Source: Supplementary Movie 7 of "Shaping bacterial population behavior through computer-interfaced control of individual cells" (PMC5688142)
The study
The authors grow E. coli in microfluidic "mother machine" channels on a microscope. Every 6 min a computer measures each cell's fluorescence and sends it its own light: green switches on, red switches off, a light-regulated promoter (CcaSR system) driving Cerulean CFP.

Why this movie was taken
It tests a part-biological, part-digital delayed negative feedback circuit. CFP adds to a virtual signal in the computer; above a threshold the cell gets red light, otherwise green. Here four cells are linked in a ring with negative coupling: at each step, an amount equal to 10% of each cell's signal is removed from each nearest neighbour. Top: CFP images (grey, brighter means more CFP) of the measurement region around each mother cell (cells 1-4; about 2.6 x 5.2 µm); other cells may enter it. Bottom: CFP level (a.u.) against time, colours matching the cell labels. Clock 0 to 1200 min, 201 frames, so about 6 min per frame. No scale bar; light stimuli not shown. That cells 1-4 are in ring order is likely but not stated.

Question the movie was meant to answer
How does CFP change over time in each cell, and how does its timing compare between neighbours?

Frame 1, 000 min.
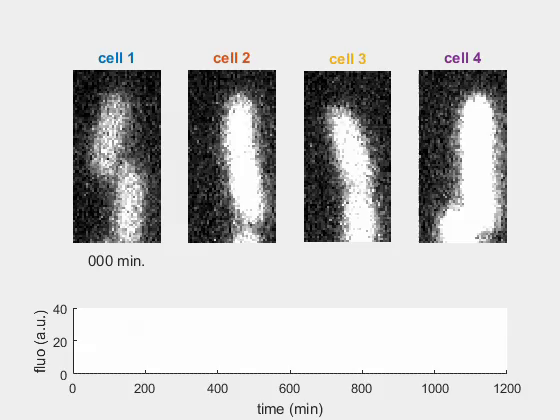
Each mother cell, held at the closed end of its channel, forms one half of an oscillator whose other half is software. In the CcaSR system, green light drives the sensor kinase CcaS to phosphorylate CcaR, which activates the promoter making Cerulean CFP; red light reverses this. CFP is generally stable in E. coli, so after shut-off it should fall mainly by dilution as the cell grows and divides. CFP feeds a virtual signal that calls for red light above threshold, and this slow accumulation, with CFP synthesis and maturation, delays the negative feedback enough that each cell could cycle. Because each cell's signal subtracts from its neighbours', a cell with high signal should keep its neighbours below threshold and in green light longer. The experiment asks whether this pushes neighbours into alternation.

The cells start unequal: cell 1 holds little CFP, cell 3 much more, and cells 2 and 4 are brighter still, with cell 4 probably highest, although display saturation hides the true differences. The cell below cell 1 is similarly dim, as expected if the two are recent sisters that shared one CFP pool. With no trace plotted yet, one image cannot show whether any cell is making or diluting CFP, so these levels do not yet establish phase.

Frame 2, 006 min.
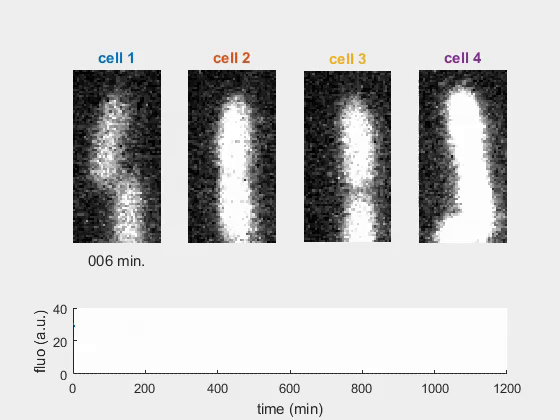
Growth and division are the clearest activity in this interval, and they matter to the circuit because growth dilutes CFP. Cell 2 has lengthened: its far end now reaches the edge of the measurement region, and the cell below has been pushed out of view, as expected when a mother cell grows against the closed channel end. Cell 3 now shows a distinct dim gap from the cell below, where the two were barely separable before. They are probably sisters finishing septation, although straightening in the channel may also have exposed the boundary. Division itself halves CFP content, not concentration.

Cells 1, 2 and 3 look slightly dimmer, which fits dilution outpacing synthesis, but one step is too close to noise to call. Cell 4 remains saturated. The plot has only a speck near 29 a.u., apparently in cell 1's colour; if so, the brighter cells probably start above the 40 a.u. axis limit. Relative timing is still unreadable.

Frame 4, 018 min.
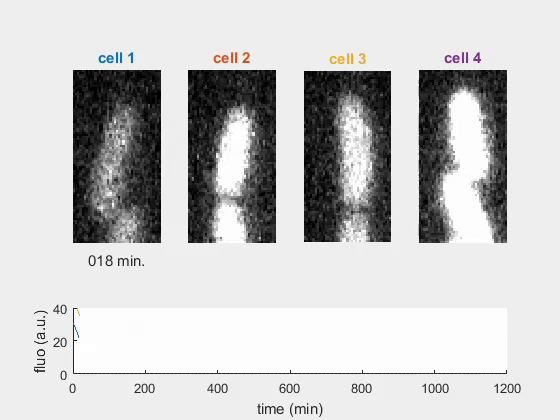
CFP is now measurably falling in cells 1 and 3, which firms up the dimming that was too slight to call earlier. Cell 1 drops from about 30 to 22 a.u. in 18 min, a half-time near 40 min, while lengthening by roughly a third since 6 min and pushing the cell below outward. The two rates roughly match, so dilution by growth can account for most of the loss, with little net CFP synthesis and no need for degradation. Cell 3 enters the plotted range at 40 a.u. and falls to about 36.

Cell 2 divides, narrowing at midcell and then showing a clear gap, yet both daughters stay bright because septation shares out CFP without changing its concentration. Cell 4 also pinches and kinks away from the cell below, probably division too.

Even the dimmest cell is declining, so cells 1 and 3 fall together. This may reflect shared earlier light treatment or the lag after green light, and does not yet reveal coupling.

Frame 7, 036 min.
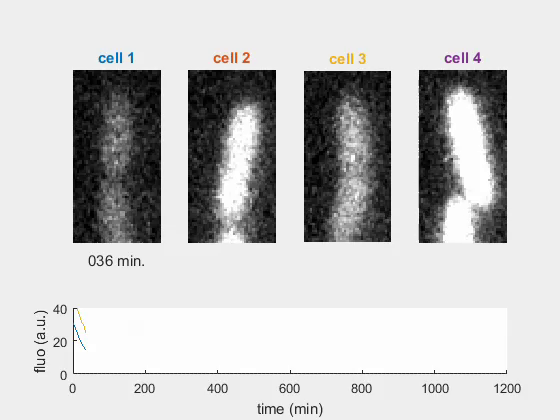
Dilution still dominates. Cell 1 falls from about 22 to 14 a.u. and cell 3 from about 36 to 25 in 18 min, both halving in roughly 30 to 35 min. That similar fractional loss despite different CFP levels suits a stable protein thinned by growth, with little new synthesis. Cell 1's curve flattens as exponential decay should, so this is no sign yet that its promoter has switched on.

Growth supports this: cells 2 and 4 lengthen by about a third, while cells 1 and 3 extend through the measurement region. Cell 1 now has a dim notch near midcell, and cell 3 a fainter one, probably septa forming. Cell 4 slides past its neighbour as two distinct cells, supporting the earlier division. Cell 2 is losing saturation toward its outer end, so it is probably declining too; cell 4 is still too bright to judge.

At least three cells therefore appear to be falling together, with no alternation between neighbours yet. Initial excess CFP and the lag before new CFP appears could both explain this.

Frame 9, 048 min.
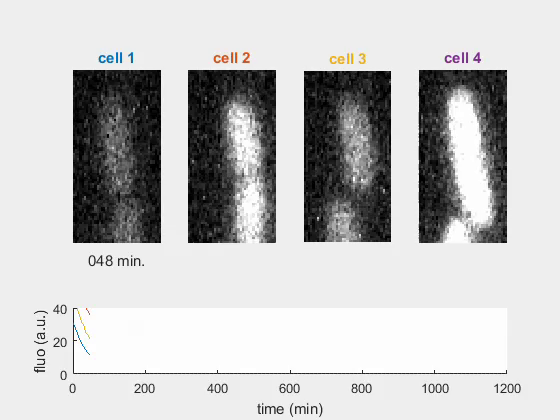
Septation now confirms that cells 1 and 3 were dividing. Cell 1 parts from its daughter across a dim gap, and cell 3's daughters have separated and shifted to opposite sides of the channel. Cell 2 has lengthened past the measurement region and shows a faint midcell notch, probably its next septum about 30 min after its last division. Cell 4 keeps elongating without a visible septum.

CFP continues to fall. Cell 1 drops from about 14 to 11 a.u., still halving in roughly 30 to 35 min, as growth alone would predict. Cell 3 falls from about 25 to 21, perhaps more slowly. Cell 2 now enters the plot at 40 and reaches about 36, confirming its decline. That fractional loss looks slow for such a fast-growing cell, so residual synthesis or CFP maturation may partly offset dilution, though the stretch is short.

Cell 4 remains above 40, its trend hidden by saturation. Neighbours 1, 2 and 3 differ in level but all move downward, so coupling has not yet produced visible alternation.

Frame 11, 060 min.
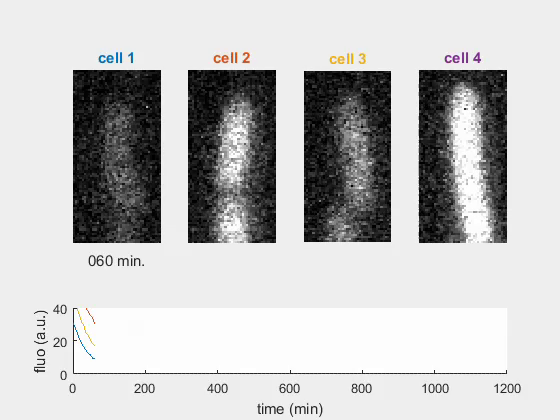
All four cells now appear to be diluting CFP, so the ring still moves in one direction. Cell 4 shows the first sign of decline: grainy, unsaturated patches appear along its body as it elongates past the measurement region, displacing the cell below. It remains above 40 a.u., so its rate is unknown, and no convincing septum is visible.

Cell 2's midcell notch has become a clear gap, confirming division, and both daughters dim. Its CFP falls from about 36 to 31 a.u., halving in 50–60 min, which is slower than expected from growth if the roughly 36 min between its two divisions is typical. Residual synthesis, or maturation of CFP made earlier, probably offsets some dilution.

Cell 3 drops from about 21 to 17 a.u., while cell 1 goes from about 11 to 9, with a slight flattening in its last step. That could be the first new CFP in cell 1, or just noise near background. No cell has turned upward, so neighbour timing still reflects starting levels more than visible coupling.

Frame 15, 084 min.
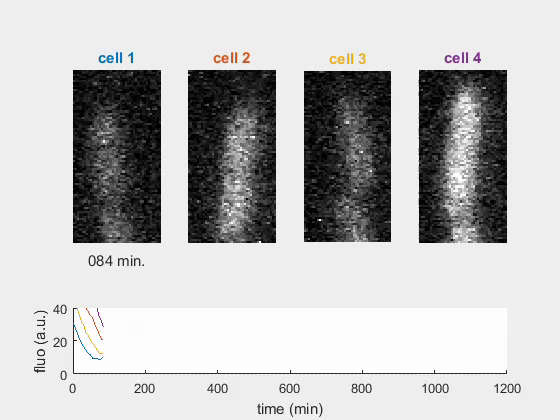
Cell 1 is the first to replace CFP as fast as growth dilutes it. Its level holds near 9 a.u. through 78 min, then edges up to about 10 even as the cell divides, whereas its earlier halving rate would have taken it to between 5 and 6. Its promoter is therefore probably on again, making the slight flattening at 60 min likely real, although a background floor could contribute to the plateau and the upturn is only one step.

Cell 3 falls from about 17 to 12 and flattens in its last step while dividing again, 35–40 min after its previous division, so new synthesis may be starting there too. Cell 2 drops from 31 to 20, now halving in about 40 min, as if its residual CFP supply is fading. Cell 4 enters the plot and reaches about 28, halving in roughly 35 min, and a constriction near its outer end suggests division.

Cells 1 and 3 thus lead 2 and 4, hinting at alternation, but their lower starting levels could explain that without coupling.

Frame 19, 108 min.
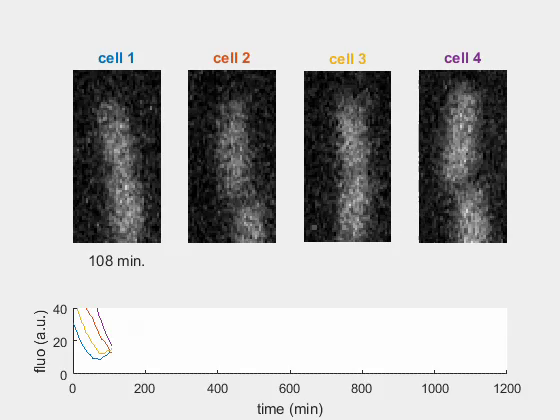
Cells 1 and 3 are now making CFP faster than growth dilutes it, while cells 2 and 4 are still diluting theirs, so the ring moves in two directions for the first time. Cell 1 rises steadily from about 10 to 13 a.u. even as it lengthens by at least 40% after 90 min, so its total CFP must have risen considerably. That rules out a background floor as the sole cause of its plateau. Cell 3 climbs from about 12 to 15, also while elongating, which confirms its promoter is on.

Cell 2 falls from about 20 to 13 and cell 4 from 28 to 17, both still close to the rate growth would give. Both divide, cell 2 roughly 40 min after its last division and cell 4 near midcell, without an abrupt change in CFP.

If the ring follows cell number, each rising cell has two falling neighbours. Strong signals in 2 and 4 could have prolonged green light in 1 and 3, but starting levels alone could still produce this offset. All four now converge at 13–17 a.u.

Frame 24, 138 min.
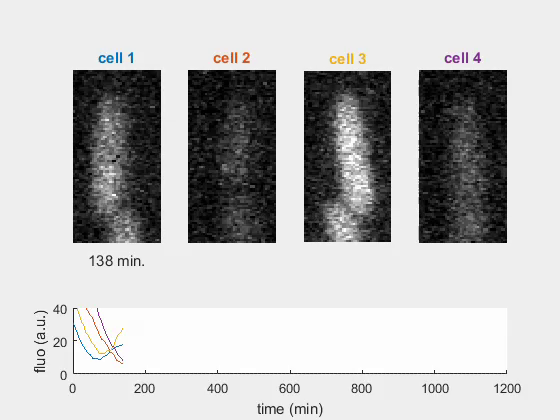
The ring has now split into two opposed pairs, with cells 1 and 3 overtaking 2 and 4, the reverse of their starting ranking. Cell 3 rises from about 15 to 27 a.u. despite dividing near 114 min and then elongating strongly, so its promoter must be highly active. Cell 1 also divides, by about 120 min, but climbs only from 13 to 18 and slows at the end. Dilution may be catching up with steady synthesis, or its software may already have called for red light; the two look alike without the light record.

Cells 2 and 4 drop from about 13 to 6 and from 17 to 8, now halving in roughly 30 min. Growth alone could do that, so the residual supply suspected in cell 2 seems spent. Both are already below the troughs of 1 and 3 (about 9 and 12), consistent with a longer off period after their larger initial CFP load. The opposition fits negative coupling, but starting levels still offer an explanation until it persists over further cycles.

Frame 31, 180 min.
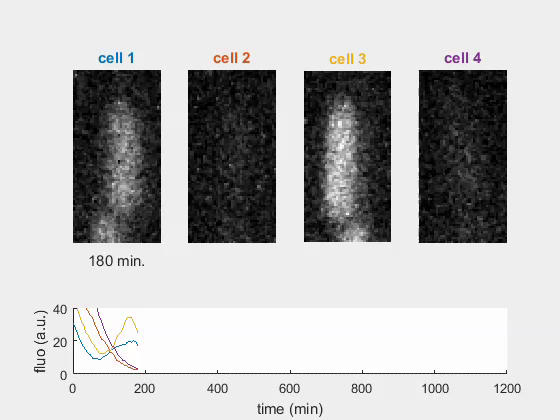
Cells 1 and 3 have reached the end of their first CFP pulse, as delayed negative feedback should produce, although without the light record red light is inferred. Cell 3 peaks near 35 a.u. at about 156–162 min, then falls to 25, soon halving in roughly 35 min. That is close to growth dilution, so its promoter is probably almost off. Its daughters separate around the peak, but division alone would not lower CFP concentration.

Cell 1 also divides, by 156 min, yet creeps up to about 20 before dropping to 17 in the last step. Its earlier slowing therefore looks more like synthesis balanced by dilution than full shut-off.

Cells 2 and 4 fade to about 2–3 a.u., near background, still halving in 30–35 min. With so little CFP left, their virtual signals probably still carry the large initial load, or green light has come but new CFP lags. All four now fall, but 1 and 3 are just past peak while 2 and 4 near a trough, preserving the opposition.

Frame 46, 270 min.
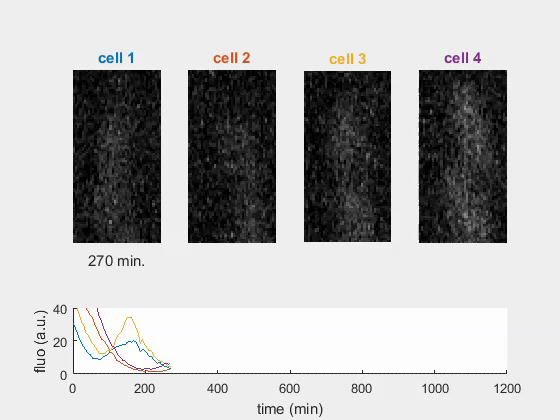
Cells 4 and 2 have switched CFP synthesis back on while cells 1 and 3 dilute theirs away, so the two pairs begin to exchange roles. Cell 4 bottoms out near 3 a.u. around 200 min and rises to about 6, and cell 2 leaves its floor of 1–2 only after about 240 min, reaching about 3. Both cells become faintly visible again.

Cell 3 falls from 25 to about 4–5 and cell 1 from 17 to about 3–4, halving every 35–40 min as they divide, so both promoters are probably off. Their brief dip and rebound near 190 min coincide, suggesting a shared measurement fluctuation.

Cell 4 overtakes both by the end. Falling signals in 1 and 3 remove less from 2 and 4, yet draining of the initial load still explains much of this delay. Cell 4 entered the plotted range later than cell 2 but recovers earlier, so load alone does not set the timing; cell-to-cell variation probably contributes.

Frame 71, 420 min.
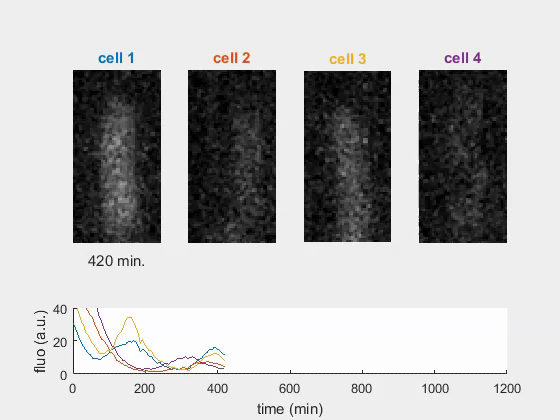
Cells 1 and 3 have fired a second CFP pulse, showing that their feedback loops can cycle repeatedly. Both bottom out near 2–3 a.u. around 300–320 min, rise together to about 16 and 12 a.u. near 395 min, then fall to about 11 and 8. Their peaks recur after roughly 225–240 min, so a shared starting load alone is a weaker explanation for their synchrony. Having the same two neighbours, if the ring follows cell number, could help hold them together.

Cell 4 fills the gap, peaking near 10 a.u. at about 310–335 min and fading to 3 while cells 1 and 3 rise, as negative coupling favours. Cell 2 does not follow it: its recovery stalls near 3 a.u., then reaches only about 7 around 370 min, just before cells 1 and 3 peak. The earlier idea of two pairs exchanging roles was therefore too neat. Cell 2's virtual signal or promoter activity probably differs, but neither is visible. Cells 1, 2 and 3 now dilute CFP, while cell 4 has stopped falling and holds at about 3 a.u., so some new synthesis there may already balance dilution, although background could also set that floor. Alternation is only partial.

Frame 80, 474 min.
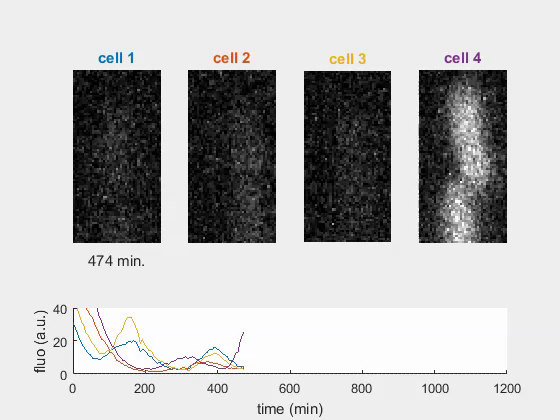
Cell 4 has started its second CFP pulse, much stronger than its first, while cells 1 and 3 empty out. From a floor near 3 a.u. that ends at about 425 min it climbs to about 25 a.u., faster than any rise so far. Its promoter must be strongly active, because growth and a division by about 456 min keep diluting it; the daughter stays similarly bright. Given the lag before CFP appears, green light probably came before 420 min.

Its troughs, near 205 and 415 min, lie about 210 min apart, close to the recurrence in cells 1 and 3. Cell 1 falls from 11 to 4 a.u. and cell 3 from 8 to 3, at near-growth rates. Subtraction by their virtual signals could have prolonged cell 4's green phase. Cell 2, however, stays near 3–4 a.u., so shared neighbours, if the ring follows cell number, do not ensure shared timing or amplitude.

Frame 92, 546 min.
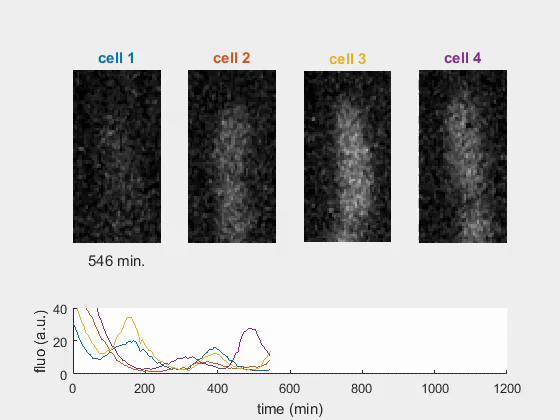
Cell 4 ends its second CFP pulse and cell 3 begins its third, but cell 1 has not yet followed, so the pair that fired together twice is now out of step. Cell 4 levels off near 28 a.u. around 490–500 min, then falls to about 11. From 510 min it halves in roughly 30 min, close to its interval of about 36 min between divisions near 498 and 534 min, so dilution with little new synthesis explains the drop, probably under red light.

Cell 3 leaves its floor of 2–3 a.u. after about 510 min and reaches about 13 while growing, so its promoter is strongly on; this upturn comes about 190 min after its last. Cell 1 is still near 2. If the ring follows cell number, both share neighbours 2 and 4, so their own signals or promoter responses must differ. Cell 1's larger second pulse may have left more signal to drain.

Cell 2 climbs to about 8 alongside cell 3, the opposite of what alternation between these presumed neighbours predicts.

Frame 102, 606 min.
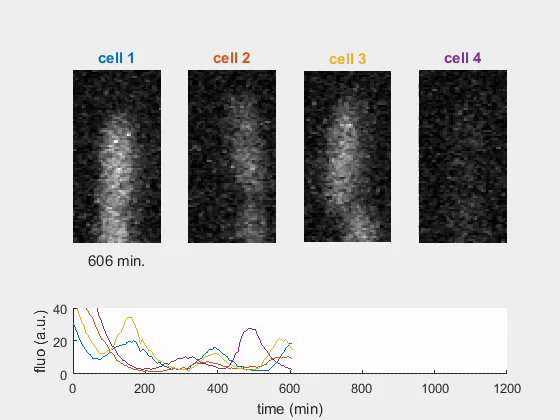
Cell 1 has fired its third CFP pulse, so its pairing with cell 3 has slipped rather than broken up. Cell 1 leaves its floor of 2 a.u. at about 545 min, some 30–35 min after cell 3, and reaches about 19 despite dividing by 576 min and lengthening, so its promoter is strongly on. Its lag fits the idea that it had more virtual signal to drain, though a slower promoter response is possible.

Cell 3 levels off near 21 between about 570 and 590 min, then drops to 15, probably under red light. Cell 4 falls from 11 to 3, halving in about 30 min, as growth alone would predict. Its emptying while 1 and 3 are high again fits alternation.

Cell 2 only plateaus near 10. It divides near 558 and again near 590 min, so fast dilution balances modest synthesis. It is raised together with its presumed neighbours, which negative coupling should disfavour, but the plateau has not clearly ended, so whether this is its peak is open.

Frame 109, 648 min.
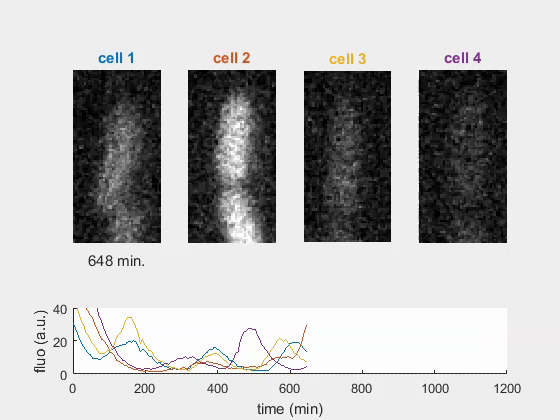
Cell 2 fires its first strong CFP pulse since the starting load drained, while its presumed neighbours 1 and 3 dilute theirs. Its CFP climbs from about 10 to 30 a.u. after 612 min even as the cell elongates and divides by 642 min, with both daughters staying bright, so its promoter must now be strongly active. Its plateau near 10 was thus a shoulder on the way up, and its main rise falls opposite 1 and 3, as alternation predicts. Accumulated virtual signals in 1 and 3 probably kept subtracting from cell 2's, prolonging green light, though a spontaneous change in promoter response remains possible.

Cell 1 holds near 19 until about 624 min, then falls to 13–14 as it divides. Cell 3 drops from 15 to 7, close to growth dilution; both are probably under red light. Cell 4 turns up from about 2.5 to 4–5, its third trough coming roughly 195 min after the second. Cells 2 and 4 thus rise together while 1 and 3 fall, the clearest opposition since the first cycle.

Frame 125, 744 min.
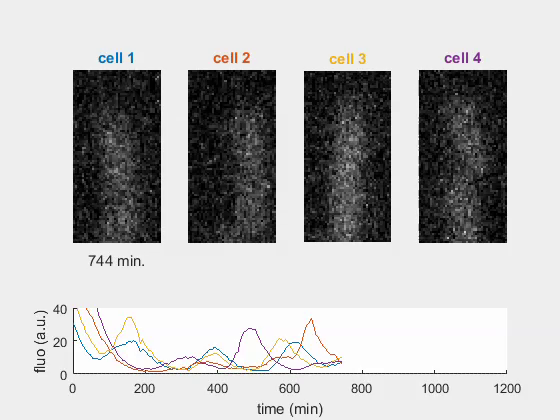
Cell 2 ends its strong CFP pulse and dilutes it away while cells 3 and 1 restart synthesis. Its CFP peaks near 34 a.u. at about 660 min, then halves in roughly 35 min, matching the interval between divisions visible by 678 and again by 714 min. Its promoter is therefore probably off under red light. It pauses near 11–12 around 714–726 min, too briefly to interpret, before reaching about 7.

Cell 3 turns up from about 4 a.u. near 690 min and reaches about 10, roughly 175 min after its previous upturn. Cell 1 follows after bottoming near 4–5 around 710 min, but gains only about 2 a.u. Cell 3 thus still leads, as in the last cycle, and both recover while presumed neighbour 2 drains.

Cell 4 stalls near 6–7, with modest synthesis probably balancing dilution, so the pairing of 2 and 4 seen at 648 min was short-lived. All four now converge near 7–10 a.u., leaving little contrast between neighbours.

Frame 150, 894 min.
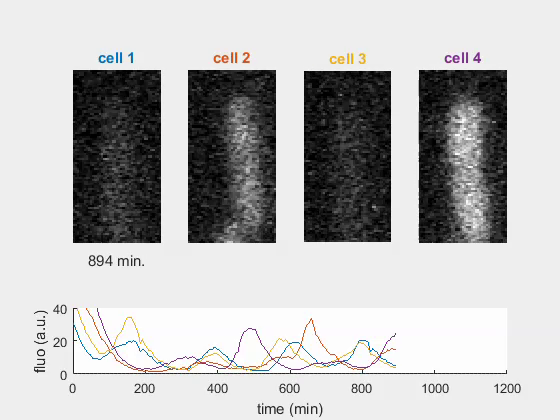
The ring now resolves into its clearest opposed pairs since the starting load drained: cells 1 and 3 fire and empty, then cells 2 and 4 take over. The convergence at 744 min was therefore a crossover. Cell 1 climbs steeply enough to erase cell 3's lead, and both peak near 19–21 a.u. around 795–815 min, before diluting to about 4–5 with a half-time near 40 min, probably under red light.

Cells 2 and 4 bottom near 2–4 a.u. around 800 min, just as the others peak, then rise together. Cell 4 reaches about 25 and still climbs, while cell 2 slows near 15; both elongate strongly after 870 min, so synthesis must outpace dilution in cell 4 and roughly balance it in cell 2. Subtraction by 1 and 3 probably prolonged their green phase. Cell 4's weak preceding pulse may also have left it little virtual signal to drain. Re-formation of the 2–4 pair, which I called short-lived, favours coupling over starting levels, though one movie without an uncoupled control cannot prove it.

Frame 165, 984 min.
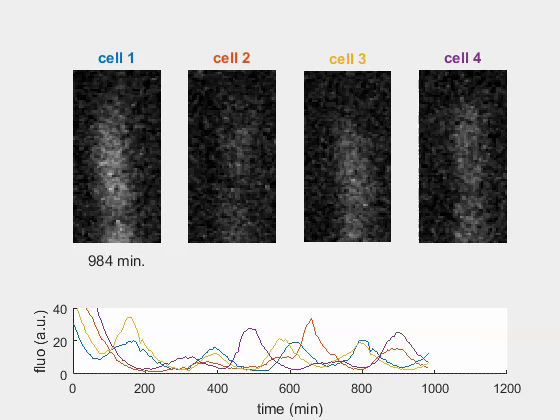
The two pairs swap roles again: cells 2 and 4 shut down CFP synthesis while cells 1 and 3 restart it, a second consecutive handover of this kind. Cell 4 crests near 25 a.u. at about 900 min and cell 2 ends its plateau near 15 shortly after. By 912 min both have divided, with their daughters still bright. They then fade to about 7 and 4 a.u., halving in roughly 35–40 min, so growth dilution with little new synthesis suffices, probably under red light.

Cell 1 turns up from 3–4 a.u. near 910 min, about 200 min after its last trough, and reaches about 12 while its neighbours drain. Cell 3 leaves its floor of 2–3 only near 940 min and reaches about 6. Cell 1 now leads this pair, reversing the earlier order, so their synchrony is loose. The 2–4 peaks trail the previous 1–3 peaks by about 100 min, roughly half a cycle, as mutual subtraction favours.

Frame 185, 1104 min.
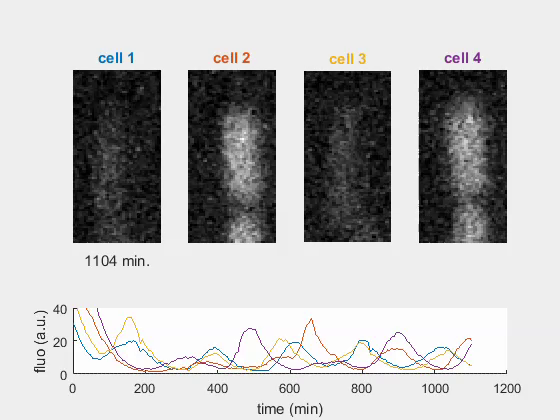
The ring completes a third consecutive handover: cells 1 and 3 end their CFP pulse and cells 2 and 4 restart synthesis. Cell 1 levels off near 16 a.u. around 1010–1030 min, and cell 3 peaks near 14 some 15 min later. Both then fall together to about 5, halving in roughly 40 min, so growth dilution suffices and their promoters are probably nearly off under red light.

Cell 2 leaves its floor of 2–3 a.u. near 1020 min and reaches about 21 despite dividing around 1056 and again by 1098 min, so synthesis outpaces dilution until its rise stops at about 1095 min. Cell 4 follows some 25 min later and is still climbing at 18, its daughter equally bright. Cell 4's larger previous pulse probably left it more virtual signal to drain.

The latest cycles, measured from trough to trough, last roughly 205–245 min across the four cells. Repeated opposition despite variable pulse heights suits negative coupling that adjusts timing more than amplitude.

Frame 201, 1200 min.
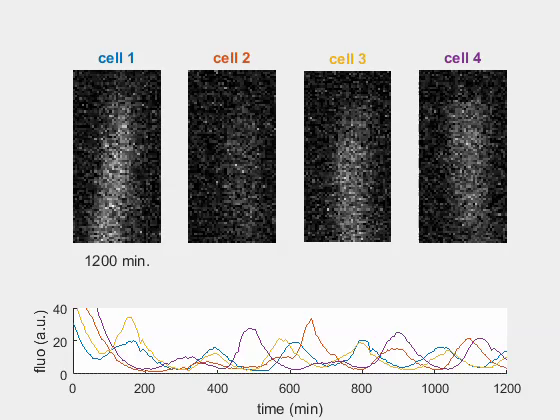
The ring makes a fourth consecutive handover: cells 2 and 4 shut down CFP synthesis while cells 1 and 3 switch it back on. Cell 2 decays from about 21 to 3–4 a.u. with a half-time near 40 min, much as growth would dilute it. Cell 4 peaks near 22 around 1120–1135 min, some 30 min after cell 2, then falls more slowly to about 9 despite divisions by 1134 and 1170 min, so fading residual synthesis or CFP maturation probably offsets some dilution.

Cell 1 turns up from about 4 a.u. near 1140 min and reaches about 13–14 while elongating strongly. Cell 3 follows some 20 min later, reaching about 9–10, so cell 1 still leads.

These upturns come roughly 215–225 min after each cell's previous one, so both cells keep a similar cycle length. Overall, irregular early timing gave way to sustained, loose alternation between presumed neighbours. Mutual subtraction probably maintains it, although without an uncoupled control this movie alone cannot prove it.

